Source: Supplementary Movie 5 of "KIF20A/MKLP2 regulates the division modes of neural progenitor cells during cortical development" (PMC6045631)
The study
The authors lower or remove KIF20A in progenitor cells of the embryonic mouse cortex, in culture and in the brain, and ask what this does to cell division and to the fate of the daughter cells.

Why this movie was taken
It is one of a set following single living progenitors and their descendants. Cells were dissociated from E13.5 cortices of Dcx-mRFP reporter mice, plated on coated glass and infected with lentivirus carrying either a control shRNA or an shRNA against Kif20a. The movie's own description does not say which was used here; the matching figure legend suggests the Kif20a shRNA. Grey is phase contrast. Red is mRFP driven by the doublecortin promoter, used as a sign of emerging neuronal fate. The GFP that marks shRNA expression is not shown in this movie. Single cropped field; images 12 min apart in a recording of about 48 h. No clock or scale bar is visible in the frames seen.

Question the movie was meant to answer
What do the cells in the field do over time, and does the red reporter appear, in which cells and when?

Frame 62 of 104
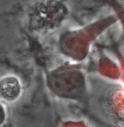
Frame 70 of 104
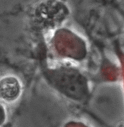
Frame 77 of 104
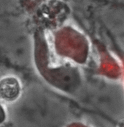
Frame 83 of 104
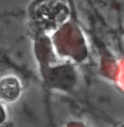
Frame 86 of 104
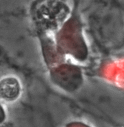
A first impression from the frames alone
A small phase-dark dot stays near the old cleavage site for about 8 h: possible deposited midbody remnant. Seen: a compact round dot, about the size of a nucleolus-like spot, is visible in the cleft from about frames 59-62. It is recognisable in most later frames shown (68-77, 83, 89-92, 98, 101, 104). It barely shifts relative to the immobile round cell while both daughters move around it. Its place is close to the middle of the furrow in frame 7. It appears only once the upper daughter's lower edge retreats, so it may have lain beneath her. Her margin then keeps a concave notch beside it. Established: KIF20A works at the central spindle and midbody in other cells, and remnants can persist after abscission. Inference: this could be a released remnant left on the substrate, which would be the only hint in this movie that abscission finished. The notes do not mention the dot. Substrate debris is the main alternative, because the glass carries many static dark marks.

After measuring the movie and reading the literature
Dark dot between sister cells: probably debris
In one movie a small dark dot sits between two sister brain cells for about eight hours, but it is first followable about seven hours after they divide and shifts as the cells move, so it is more likely a clinging scrap than a leftover of division dropped on the glass, although no marker was used to identify it.

The question was whether a dark dot between two newborn sister cells is a midbody remnant, the scrap left when the last bridge between daughters is cut. Two tests would decide it. A midbody marker cannot be applied to this recording. Tracing the dot back to an earlier object was tried and failed. The origin is therefore untested.

What is seen: in this one pair the dot is real. It can be followed in 43 of 43 frames from 62 to 104, 8.4 h, well above background. It is about 4 px wide, roughly a tenth of the mitotic mother.

Three parts of the first reading need changing. First, timing: by eye it is followable from about frame 44, some 7.4 h after cleavage. At its early site, 17 of 18 odd frames from 9 to 43 lack a spot of its strength; frame 37 is the exception, and isolated dark spots appear nearby in frames 31-32. Second, place of emergence: in frames 57-61 it is a bump on the lower daughter's margin, not something uncovered by the upper one. Third, it shifts about one diameter, while the reference cell moves about half a pixel. It ends within 1-2 px of the old furrow centre, having started about 4 px away. That final place was mostly under the upper daughter earlier, so it cannot be cleared of a hidden dot.

An ordinary source is at hand. A textured cluster sits at that corner of the lower daughter from frame 8, with marks near the mother's edge before she divides. Granular material and a process reach the margin in frames 42-46, and the upper daughter's process crosses in 50-56. I infer a clinging scrap or process residue, about 70%. A remnant on the lower daughter's surface is about 15%. The dot has no GFP or RFP excess, which excludes neither.

In 0 of 2 other phase movies could a dot be tied to a furrow, though Movie 3 has one undecided larger candidate. Knockdown and control cannot be compared.

The source paper does not mention the dot; Fig. 3a marks fate only and Supplementary Fig. 4 shows stained remnants. Long-lived remnants on or near cells are already known, including in neural progenitors. This dot should not be used as evidence that abscission finished.

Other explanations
(A) Midbody remnant carried on a daughter's surface: about 15%. For: round, small, between sisters, long-lived; remnants can stay on cell surfaces (PMC9603694); final place near the furrow centre. Against: no bridge bulge seen by eye in the cleft soon after division; followable only from about 7.4 h; no marker. 12-min sampling and one focal plane could hide it. 
(B) Remnant deposited on the glass and uncovered by the upper daughter (first reader): about 6%. For: the dot's late position was under the upper daughter in frames 9-61. Against: when it first becomes clear it is at the LOWER daughter's margin, about 4 px from there, and it moves. 
(C) Fixed mark on the glass: about 4%. Same evidence for and against. 
(D) Halo or optical effect: about 5%. Against: present in 43 of 43 frames through large changes of halo and cell shape; the bright cleft does raise its contrast. 
The notch in the upper daughter does not separate these.

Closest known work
Nearest: PMC9603694 (review; passages opened): remnants may stay on the cell surface, be released or be taken up; in E11 neural stem cell cultures they associate more with proliferative than neurogenic divisions. Same: persistent remnants beside cultured neural progenitor daughters. Different: identified remnants, no marker here, and a neuron-neuron division. Left as new: nothing established. 
PMC4551859 (passages opened): midbodies released by neural progenitors, and MKLP1-GFP midbodies in Neuro-2a cells; different: marker-based. 
PMC6639393 (passages opened): extracellular midbodies taken up by HeLa cells, 57% (n = 14) visible after 16 h; different: fluorescent, intracellular. 
PMC7142149 (passages opened): time-lapse of neural progenitors, abscission failure on Cep55 loss; no late dot in the passages read. 
Ettinger 2011 was not found in the open set; known only as cited by PMC4551859.

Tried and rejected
Automatic backward tracking from frame 62: jumps between structures and loses the dot. Texture-energy tracking of the early cluster: followed the halo, so continuity is untested. Registration on the upper debris clump (apparent shifts up to 3.7 px as it changes shape) and on the right-hand speck (6-9 px when cells cross it, under 1 px in most other sampled frames): not used. Dot census: finds the known dot in only some frames and also fires on nucleolus-like spots and edges; not used as a rate. Movie 3 candidate: dark round dot at about (33,36) from frame 6, larger, beside a granular cell, with dark marks already there in frames 4-5; not accepted as a remnant, not excluded either.

